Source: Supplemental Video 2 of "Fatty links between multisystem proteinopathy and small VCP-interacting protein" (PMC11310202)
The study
The authors work on VCP, an ATPase mutated in multisystem proteinopathy, and on SVIP, a small protein cofactor that binds it. SVIP has sites near its N-terminus predicted to carry fatty acids. They express tagged normal or mutant versions of both proteins in cultured cells and test what these sites do for the location of the two proteins and for the cells.

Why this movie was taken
It is the normal condition, to be compared with cells expressing a version of SVIP mutated at one predicted site. HEK293T cells (a human line) were transfected with wild-type VCP-GFP and wild-type SVIP-mCherry and filmed live by confocal microscopy about 18 hours later. Only the red channel is shown: red is SVIP-mCherry. VCP-GFP is present but not displayed here; companion movies show the green channel and the merge. Single panel, 61 frames; no clock is printed and the frame interval is not stated. Scale bar 10 µm.

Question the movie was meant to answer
Where in the living cell is SVIP found when it is expressed together with VCP, and does its distribution change over time?

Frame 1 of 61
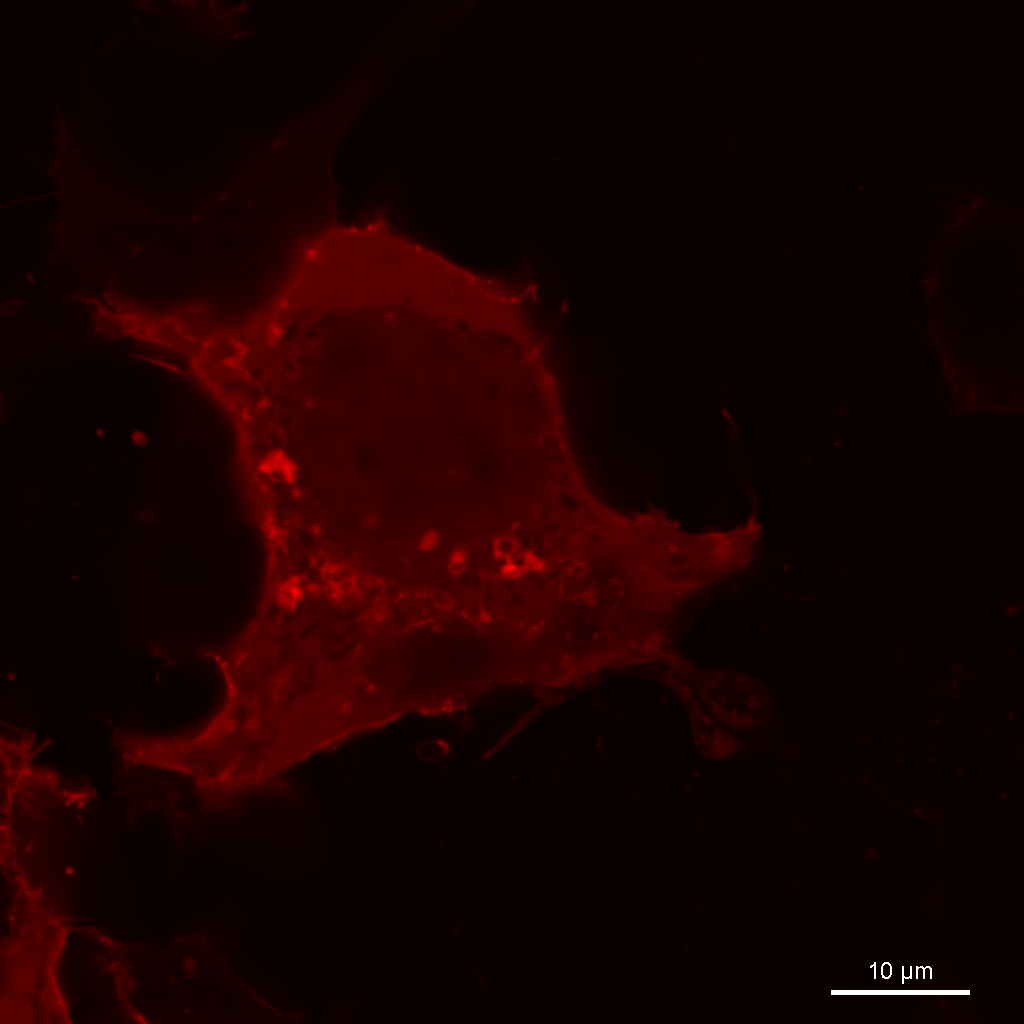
SVIP is dividing itself between membranes and cytosol in this HEK293T cell. SVIP is a small adaptor of under 80 residues that binds the N-terminal region of the hexameric ATPase VCP, which uses ATP to pull ubiquitinated proteins out of membranes and complexes. In other work, SVIP inhibited ER-associated degradation, and its overexpression in HeLa cells drew VCP to the plasma membrane and to LAMP1-positive vacuoles beside the nucleus, which needed SVIP's myristoylation site [PMC3164199]. Myristate gives weak, reversible membrane attachment, and palmitate would hold it more firmly. This wild-type cell sets the baseline against which a mutated lipid site can be judged.

SVIP-mCherry outlines the cell edge and its fine protrusions, as expected for a plasma membrane pool, and concentrates on clustered vesicles beside the nucleus. Several of these are rings about a micrometre across with dim centres, so SVIP sits on their limiting membrane rather than filling them. They are probably late endosomes or lysosomes, though no organelle marker confirms this. Short tubules lie among them. A diffuse cytosolic pool remains, while the large nucleus is dimmer, with faintly darker spots that are probably nucleoli. The cell touching the upper-left protrusion carries far less SVIP and another at the field's corner about as much, the uneven uptake expected of transient transfection. Overexpression may enlarge the vesicles or saturate lipidation, and VCP's position cannot be read here.

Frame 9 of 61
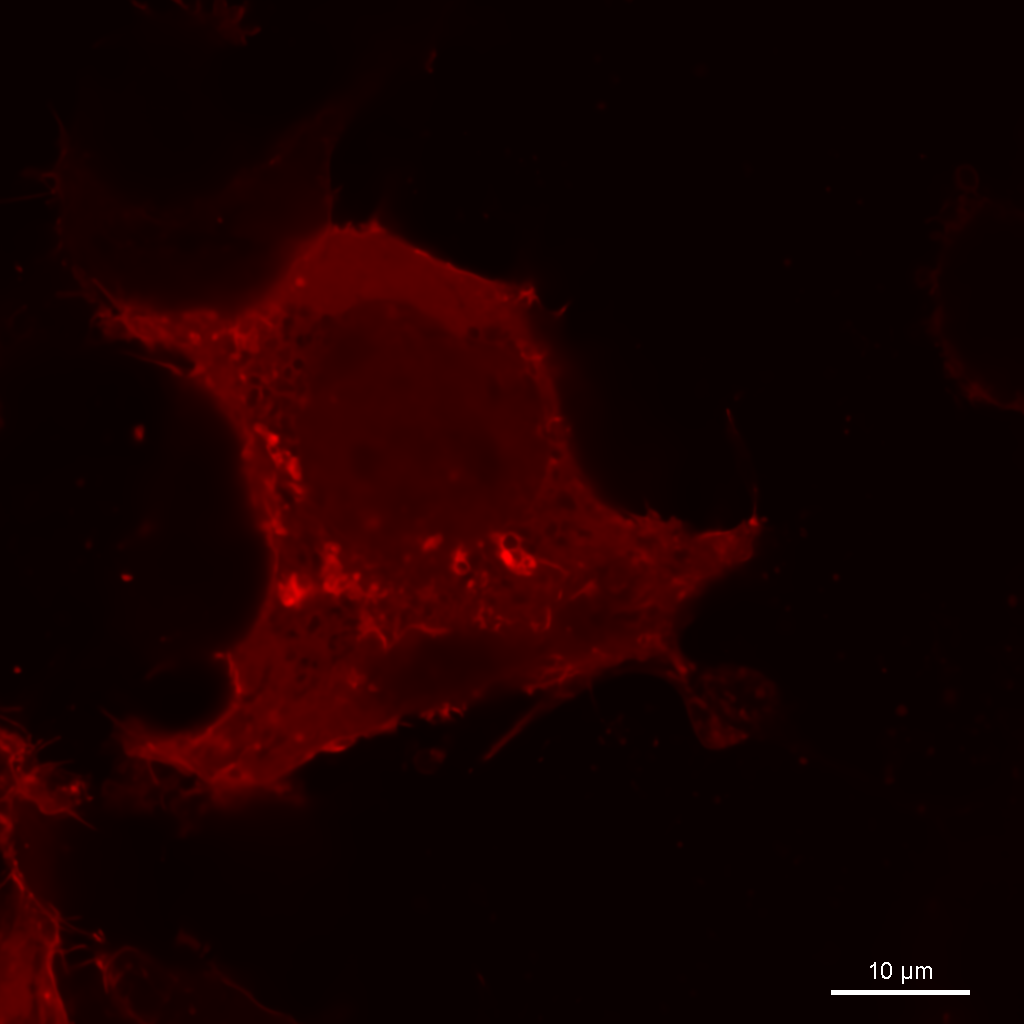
The SVIP-bearing organelles are rearranging while SVIP's overall division between membranes and cytosol holds steady. The compact vesicle cluster between the nucleus and the concave cell edge is intact through frame 2, draws out along the nucleus by frames 4 to 6, then becomes a looser chain of small elements by frame 9. Microtubule motors pulling on endolysosomal membranes probably cause this stretching, though vesicles tilting out of the thin confocal section would look similar, and true fission is not resolved.

At the lower end of that edge, a ring opens around a dark lumen at frames 3 to 7 and then closes into a solid-looking patch by frame 9, so SVIP stays on this cluster while the visible shape of its membranes changes within a few frames. The ring group below the nucleus stays in place and tightens around one persistent dim lumen. The short tubules nearby change shape and position between frames, as mobile endosomal carriers would. The plasma membrane pool and dimmer nucleus persist, so SVIP probably travels with its membranes, though molecules exchanging with the cytosol would be invisible here.

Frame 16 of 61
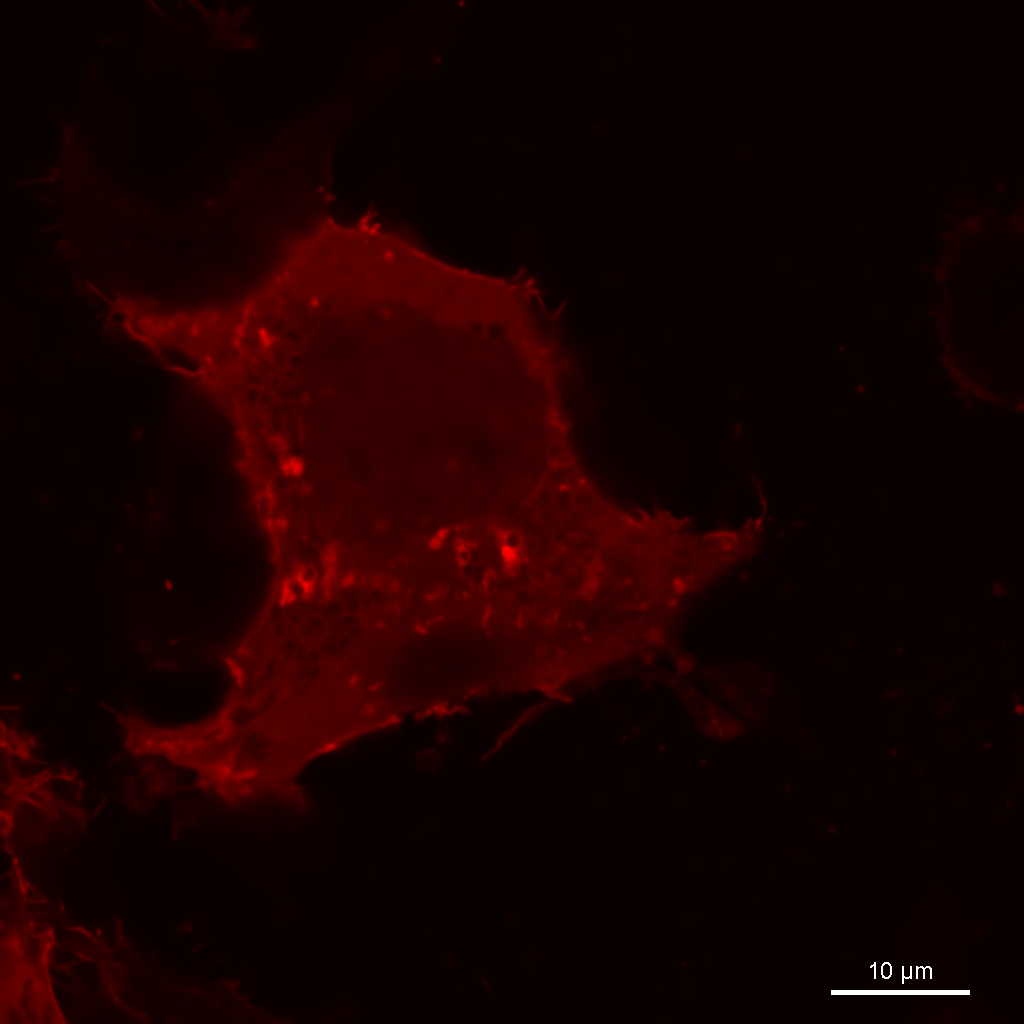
The SVIP-bearing organelles keep regrouping, while SVIP's division between membranes and cytosol changes little. The chain between the nucleus and the concave cell edge stays elongated through about frame 14, then loses its outer elements, leaving one compact body with faint remnants by frames 15 to 16. Bright elements stand out again in the neck of the upper-left protrusion at frames 15 to 16. That neck already held bright, shape-changing elements in the first frames, so these need not have come from the chain, and no continuous track links the two sites.

The patch at the lower end of that edge opens again into small rings by frames 14 to 16, as it had around frames 3 to 7, probably because its vesicles turn or separate. This repeat strengthens the case that SVIP coats limiting membranes. The ring below the nucleus keeps its lumen, with SVIP brightest on one side, either a membrane subdomain or an attached vesicle. Many small dark oval compartments still lack a bright SVIP rim; some are probably mitochondria, so SVIP's membrane association appears selective.

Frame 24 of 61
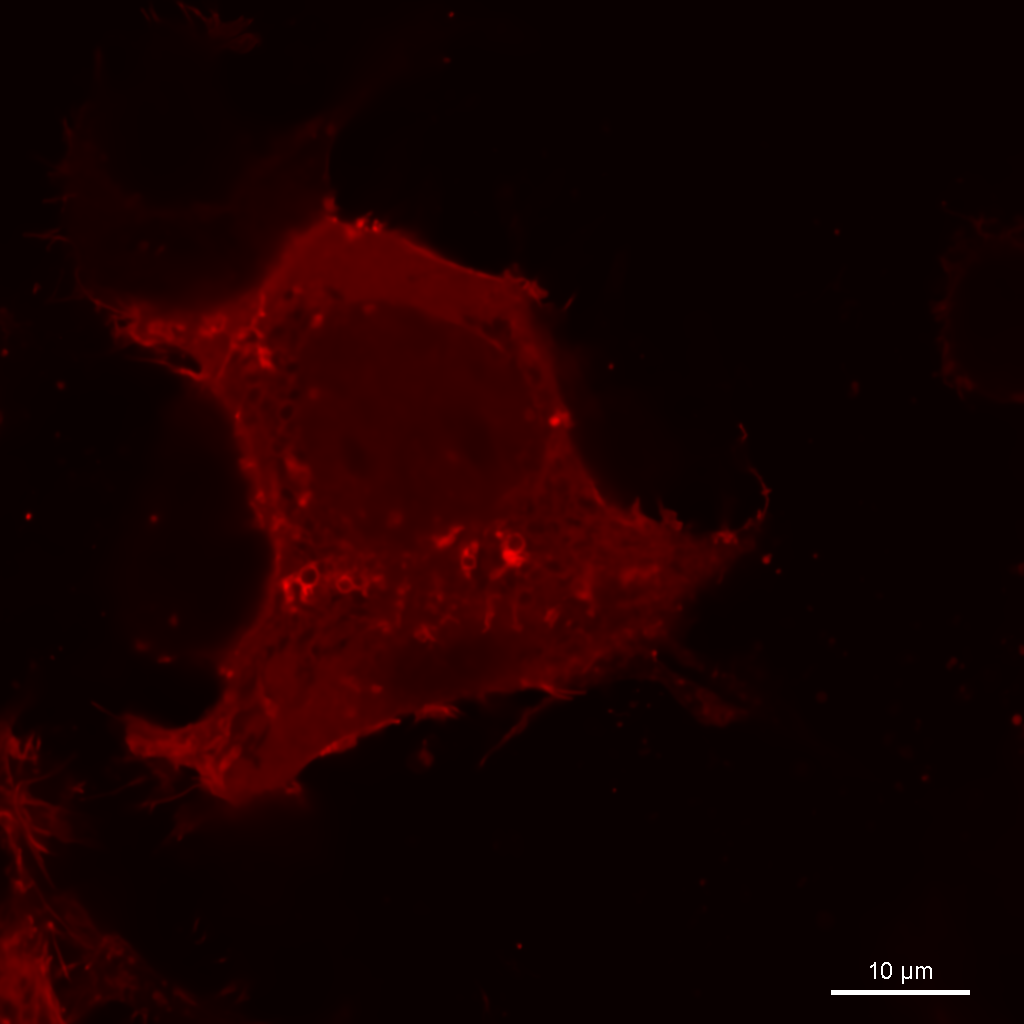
SVIP increasingly reveals itself as the coat of distinct ring-shaped organelles. In the group at the lower end of the concave edge, one ring opens clearly around a dark lumen by frames 18 to 20. A second, fainter ring stands out on its inward side by frames 23 to 24, and another ring, also open by frame 23, sits in the upper-left protrusion, so SVIP-coated vesicles occupy the periphery too. These late-appearing vesicles may have moved into the section, swollen or gained SVIP.

The compact body beside the nucleus loosens from about frames 20 to 21 into dimmer elements strung along the nuclear margin, so its earlier compaction was temporary. That suggests tethered or clustered vesicles rather than a solid SVIP aggregate. Below the nucleus, the large ring keeps its lumen and bright flank throughout, which favours a lasting attached vesicle or membrane domain. SVIP also builds up in a spot at the opposite cell edge from about frame 17 and persists there, probably a membrane fold or a vesicle held near the surface.

The cytosolic, cell-edge and nuclear levels hold steady, but SVIP on bright vesicles is now roughly a sixth lower than in the first frames, so the vesicle pool in this section has begun to shrink.

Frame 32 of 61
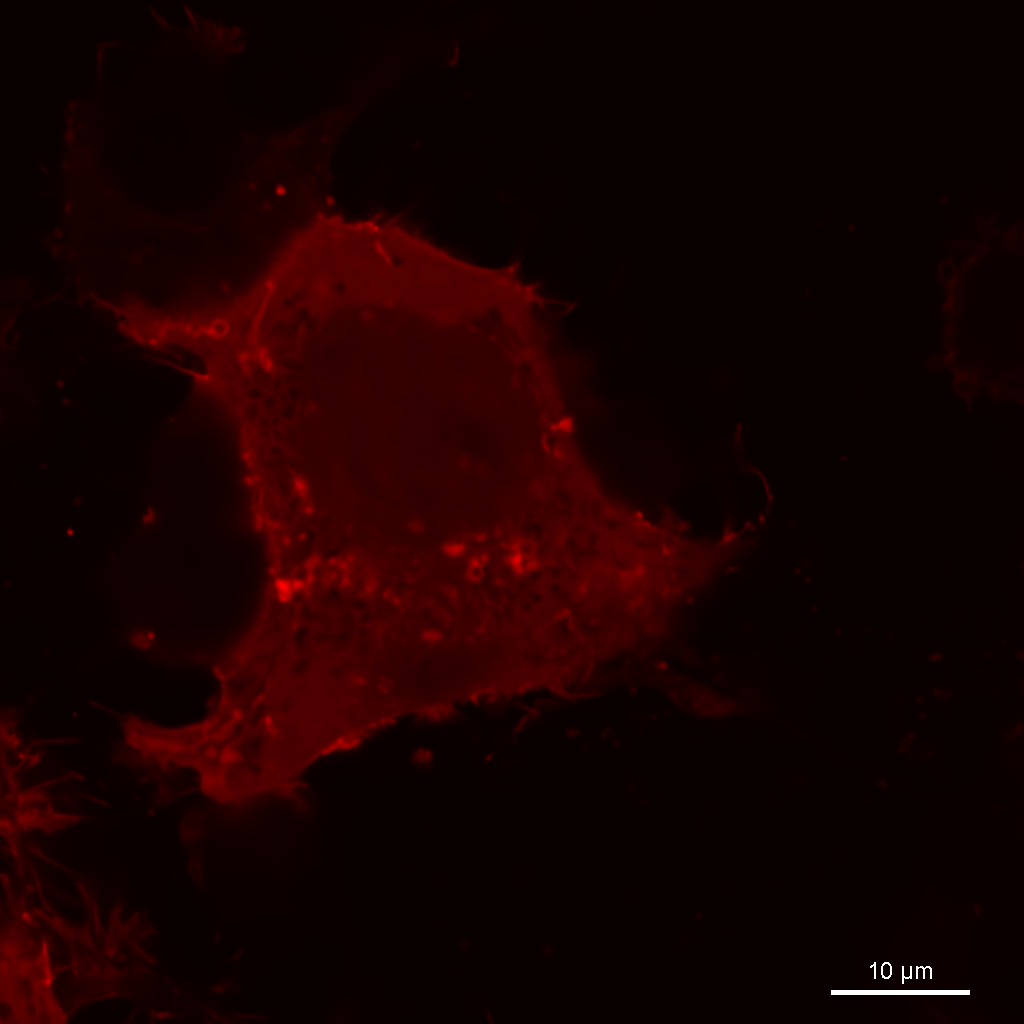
SVIP stays on ring-shaped organelles whose rims keep their lumens while the SVIP packed beside them changes. The large ring below the nucleus becomes narrower and fainter around frames 27 to 28, yet its lumen remains visible and is clear again by frames 29 to 30. The bright flank next to it shrinks and loosens from about frame 29, so SVIP-rich material, probably attached vesicles, is separating from a vesicle that itself survives. A smaller ring beside it also persists.

At the lower end of the concave edge, the open ring is still clear at frames 30 to 31 and only faint by frame 32, as SVIP gathers into a bright body next to it. Crowding or rotation out of the section explains this more easily than collapse; fusion is not shown. In the upper-left protrusion, the SVIP-coated ring stays open.

By frames 31 to 32, the persistent spot at the opposite edge gains a hooked extension around a dark gap. This favours a folding or invaginating plasma membrane, possibly macropinocytic, although uptake is not seen. The cytosolic and plasma membrane pools show no clear shift, while the signal on bright vesicles drifts down to about three quarters of its starting level.

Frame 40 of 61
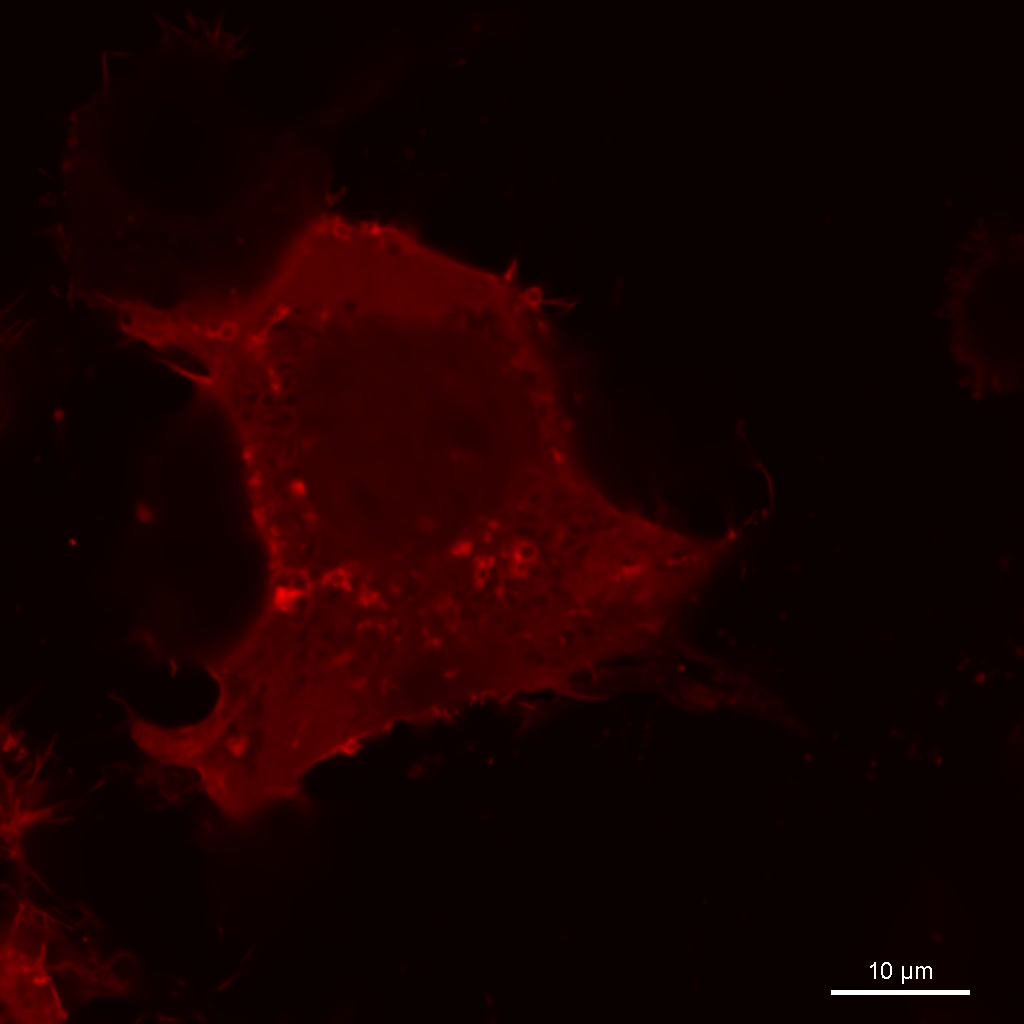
SVIP now coats two neighbouring open vesicles at the lower end of the concave edge. One ring opens beside the bright body by frame 36, a second shows beneath it by frames 37 to 38, and both lumens can still be made out at frame 40. SVIP is far brighter where they meet the body than on their free sides. Just inward, loose elements condense around a small ring by frame 40, which suggests tethering. Below the nucleus, the large ring stays open, and a smaller lumen becomes clear against it by about frame 39, while its bright flank keeps dispersing. SVIP-coated vesicles therefore keep contact with one another while the material between them rearranges.

Thin SVIP-bearing strands run from the concave-edge cluster toward the lower-left protrusion at frames 33 to 35, then fade. They may be endosomal tubules or membrane folds. The hooked structure at the opposite edge shrinks and is gone by frame 40; with no inward-moving vesicle seen, retraction or drift out of the section is as likely as uptake.

An SVIP-poor pocket in the cytoplasm below the vesicles, present since the first frame, has been filling in, so the cell is changing thickness here or the section is shifting through it. The cytosolic and plasma membrane pools stay much as before.

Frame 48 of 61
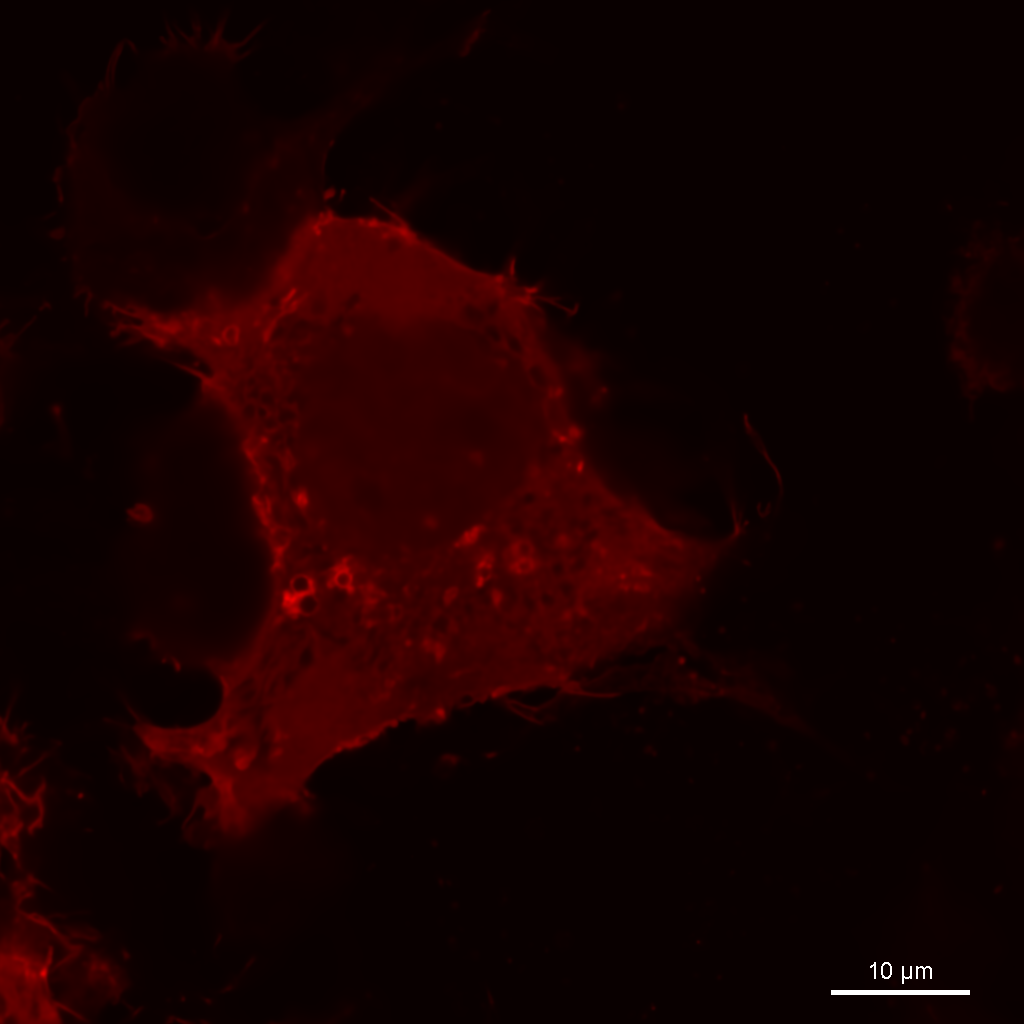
SVIP keeps marking the same two open vesicles at the lower end of the concave edge, and the arrangement lasts. Both lumens, open since about frames 36 to 38, sharpen by frame 43 and stay dark through frame 48; the rims are about 1.4 and 1.6 micrometres across. The lower vesicle has the thinner, more uneven SVIP rim, brightest where it meets its neighbour and the bright body, so contacts between these membranes hold more SVIP than their free sides, or extra small vesicles sit there. The small ring just inward stays open within its tight group, which suggests tethering or clustering; no fusion is resolved.

Below the nucleus, the large ring and the smaller lumen joined to it fade between frames 43 and 46 and are faint at frame 48, although the ring beside them stays fairly sharp. That fits vesicles turning or drifting through the section better than a general loss of focus, though loss of SVIP from them is possible. Small SVIP-bearing elements also collect along the opposite cell edge beside the nucleus from about frame 44, either vesicles arriving or membrane folding.

The signal on bright vesicles is about a third below its starting level, while the cytosolic and plasma membrane pools show no clear change.

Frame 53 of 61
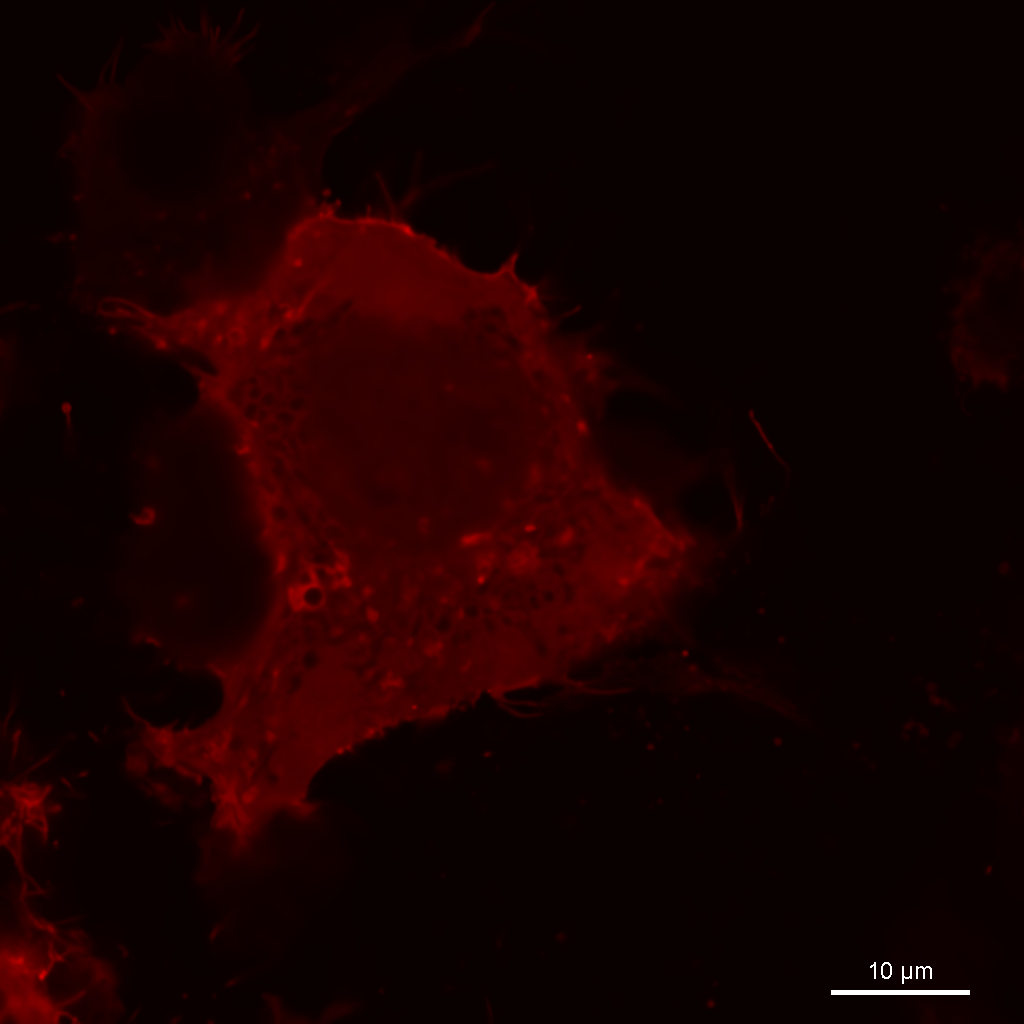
The SVIP pool on bright vesicles shrinks quickly in this interval, by about a third from frames 46 to 49 to frames 51 to 54, while the cytosolic, plasma membrane and nuclear levels hold. At the lower end of the concave edge, the bright body between the rings disperses and the upper vesicle loses its clear lumen by frame 53. The lower one keeps its dark lumen and an uneven rim of SVIP, so the loss is not a general release of SVIP from membranes. The small inward ring comes only about 0.4 micrometre closer to the upper vesicle before its outline breaks up. Tethering could hold them, but no fusion is shown.

The bright body beside the nucleus fades by about frame 51, and the large ring below the nucleus blurs into a patch. Vesicles leaving the thin section, or membranes losing SVIP, could each explain this. The released amount would be too small a share of the cell's SVIP to show as a brighter cytosol.

At the opposite edge, thin SVIP-lined processes extend from the surface over a dim neighbouring body from about frame 49, and the right-hand corner has drawn back by about 3 micrometres since the first frame. The cell is reshaping, so its section is probably not the same slice. Dark, rimless oval compartments remain numerous, supporting selective membrane association.

